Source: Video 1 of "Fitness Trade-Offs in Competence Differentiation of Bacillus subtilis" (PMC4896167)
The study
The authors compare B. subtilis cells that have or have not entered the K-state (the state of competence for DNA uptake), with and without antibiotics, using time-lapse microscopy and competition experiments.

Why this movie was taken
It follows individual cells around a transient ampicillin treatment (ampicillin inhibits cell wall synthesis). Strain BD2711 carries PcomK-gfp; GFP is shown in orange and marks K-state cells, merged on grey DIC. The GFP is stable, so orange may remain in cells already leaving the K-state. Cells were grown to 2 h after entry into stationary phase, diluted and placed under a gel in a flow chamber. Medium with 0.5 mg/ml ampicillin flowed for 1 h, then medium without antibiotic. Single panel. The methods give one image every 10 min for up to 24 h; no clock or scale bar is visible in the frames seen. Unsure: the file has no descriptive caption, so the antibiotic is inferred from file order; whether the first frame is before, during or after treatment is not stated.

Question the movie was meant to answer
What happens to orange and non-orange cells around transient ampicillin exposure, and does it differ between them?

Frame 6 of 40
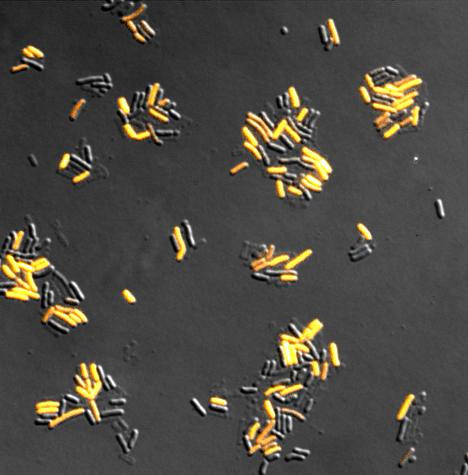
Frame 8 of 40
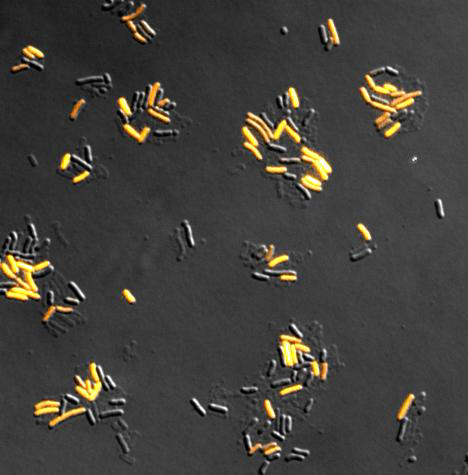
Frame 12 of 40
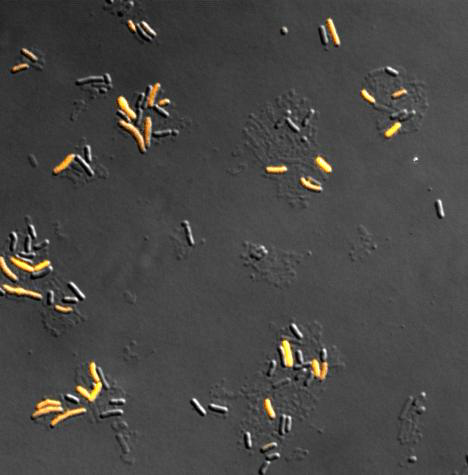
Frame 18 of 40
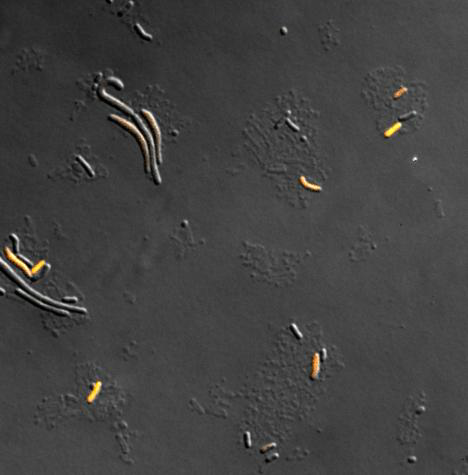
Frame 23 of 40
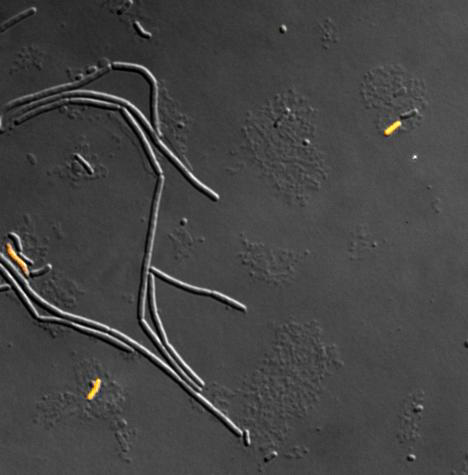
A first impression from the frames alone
GFP stays bright in a club-shaped old end while the extending part is dark: compartments, or two cells of different states joined. Seen: around frames 14-17, signal concentrates at the club or hook end while the lengthening part is dim or dark, and a grey tip appears below the expressing rods in the same bundle. Established: cytoplasmic GFP equalises within seconds in one compartment, so a lasting step implies a septum or separate cells. Inference: either an early septum separates an inert K-state compartment from a growing one, or the dark growing part came from an abutting non-expressing cell. The second option would undermine the claim that this founder was a K-state cell, and pure whole-cell dilution does not explain a step.

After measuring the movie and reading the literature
Waking filament splits into bright and growing parts
In 2 of 8 regrowing bacterial filaments followed closely, one part grew and lost its green marker while an attached part kept the marker and barely grew; in one of the two, the bright part then disappeared on its own.

K-state cells of B. subtilis do not grow; after ampicillin a minority wake and elongate. The reader saw waking filaments with a bright old end and a dark growing end and asked whether this means compartments, or a K-state cell joined to a different cell. No raw GFP, membrane dye or DNA stain exists, so a septum and the cause of stalling are untested. I followed eight regrowing filaments in three movies, chosen rather than sampled; two show a lasting split.

The left-edge filament is one. At frames 9-11 it is a single orange rod; a swelling appears at frame 12. Until frame 14 arm and tail dim in step (to 0.69 and 0.72). Then the arm stays level and the tail keeps falling: arm/tail is 1.2, 2.2, 3.2 and 7.2 at frames 14-17. The arm is no wider than the tail, so thickness does not explain it. The tail goes from 23 to 44 px, the arm from 17 to 20. At frame 18 arm and swelling vanish, leaving a faint ghost, while the tail has a rounded end where the boundary was and goes on growing. Loss of one part alone is the stronger evidence for separate cytoplasms. Because the tail was orange at first, a non-expressing neighbour is unlikely; an older hidden septum is not excluded.

The hook is not a case. Its thick club dims along with the rest, is dark by frame 18 and elongates. Grey tips of neighbours are graded, with some edges set by compression. Step heights are inflated: the tail's signal falls about eightfold for a twofold growth. The bright part is not constant either; its window loses 28 percent.

The second lasting case follows erythromycin. A continuous orange filament, slightly dimmer on its left, yields a short bright cell (70 against flanks of 10 and 9 at frame 38) that stays about 13-17 px long and orange to frame 48. Neither of the two rifampicin founders followed keeps a bright part; both show brief unevenness.

The simplest reading is division with unequal regrowth, stable GFP diluting only where there is growth. The ingredients are known: the source paper describes an arrested K-state cell beside a growing sibling, and escape delays elongation and division. I found no report of split fate within one recovering filament, in seven searches of open papers. With two cases in eight, it is a lead, not a rule. Separately, two of three cells arrowed in Figure 4A look like ghosts at frames 20 and 22, after its last panel.

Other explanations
(a) Growing part came from an abutting NON-expressing cell: 0.04. For: neighbours touch. Against: the tail is itself orange at f9-14 (123 vs arm 157 at f12); Movie 2 flanks are orange first.

(b) Septum already there before regrowth (joined K-state sisters): 0.2. For: chains are common; saturated colour and coarse pixels could hide a boundary; arm/tail is already 1.28 at f12. Against: arm and tail dim in step from f12 to f14 although only the tail lengthens, as in one shared cytoplasm; no constriction seen at f9-11.

(c) Threshold, thickness or compression alone: 0.1 for the left-edge filament; 0.8 for the hook; likely for grey tips. For: subtracted black level, 8-px colour edges. Against: arm no wider than tail but 7x brighter at f17; one part lost alone at f18.

(d) Overlap with another bright cell: 0.07. For: two parallel orange rods until f8. Against: one is gone by f9 with a ghost left; no second outline at f14-17.

(e) Bright part left the field instead of lysing at f18: 0.15. For: image edge. Against: faint ghost; even so, the parts were separate.

(f) Bulge is ampicillin wall damage that stalls that part: 0.5 as the cause of stalling in Movie 1, untested; cannot account for the erythromycin case.

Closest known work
Nearest opened: PMC4896167 (source, opened). Same: one sister arrested in the K-state while the other grows (Fig 1A text). Differs: entry in stationary phase, not recovery after antibiotic. Left as new: two single-filament examples of split behaviour during recovery, one with loss of the bright part.

PMC4474612 (opened, passages): ComGA and MreB hold back elongation, ComGA and Maf hold back division, during escape from competence for over 90 min. Same: delayed regrowth. Differs: population lengths; no split within a filament.

PMC12403567 (opened, passages): forced comK blocks division and replication, elongates and kills cells. Differs: induced expression, no recovery asymmetry.

PMC12074638 and PMC7394356 (abstracts only, not opened): single-cell histories of E. coli persisters; filamentous ampicillin persisters. Differ: species, no K-state; their division details were not checked.

Seven searches made, open-licence papers only; Briley 2011 and Hahn 2015 known only as cited.

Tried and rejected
Hook club as an inert compartment: rejected; it dims with the rest and elongates. Grey tips as a joined dark cell: not supported; graded decline and compression edges. Conservation of total GFP (a test of dilution): came out uninformative, since an unknown black level is subtracted. DIC variance as a lysis test: weak; 45.6 to 29.9 at f18 but back to 49.9 at f19 as neighbouring filaments enter the window, so the ghost is a by-eye call. Constant GFP in the bright part: not met, arm+bulb window falls 28 percent. Perfectly even starting signal in Movie 2: not met (left flank lower at f33-34). Duplicate frames: none flagged in Movies 1 and 2. Colour drop-outs at f30 and f37 of Movie 1 and f37 of Movie 3 lie outside the frames used; f18 is not a drop-out because other cells stay yellow.

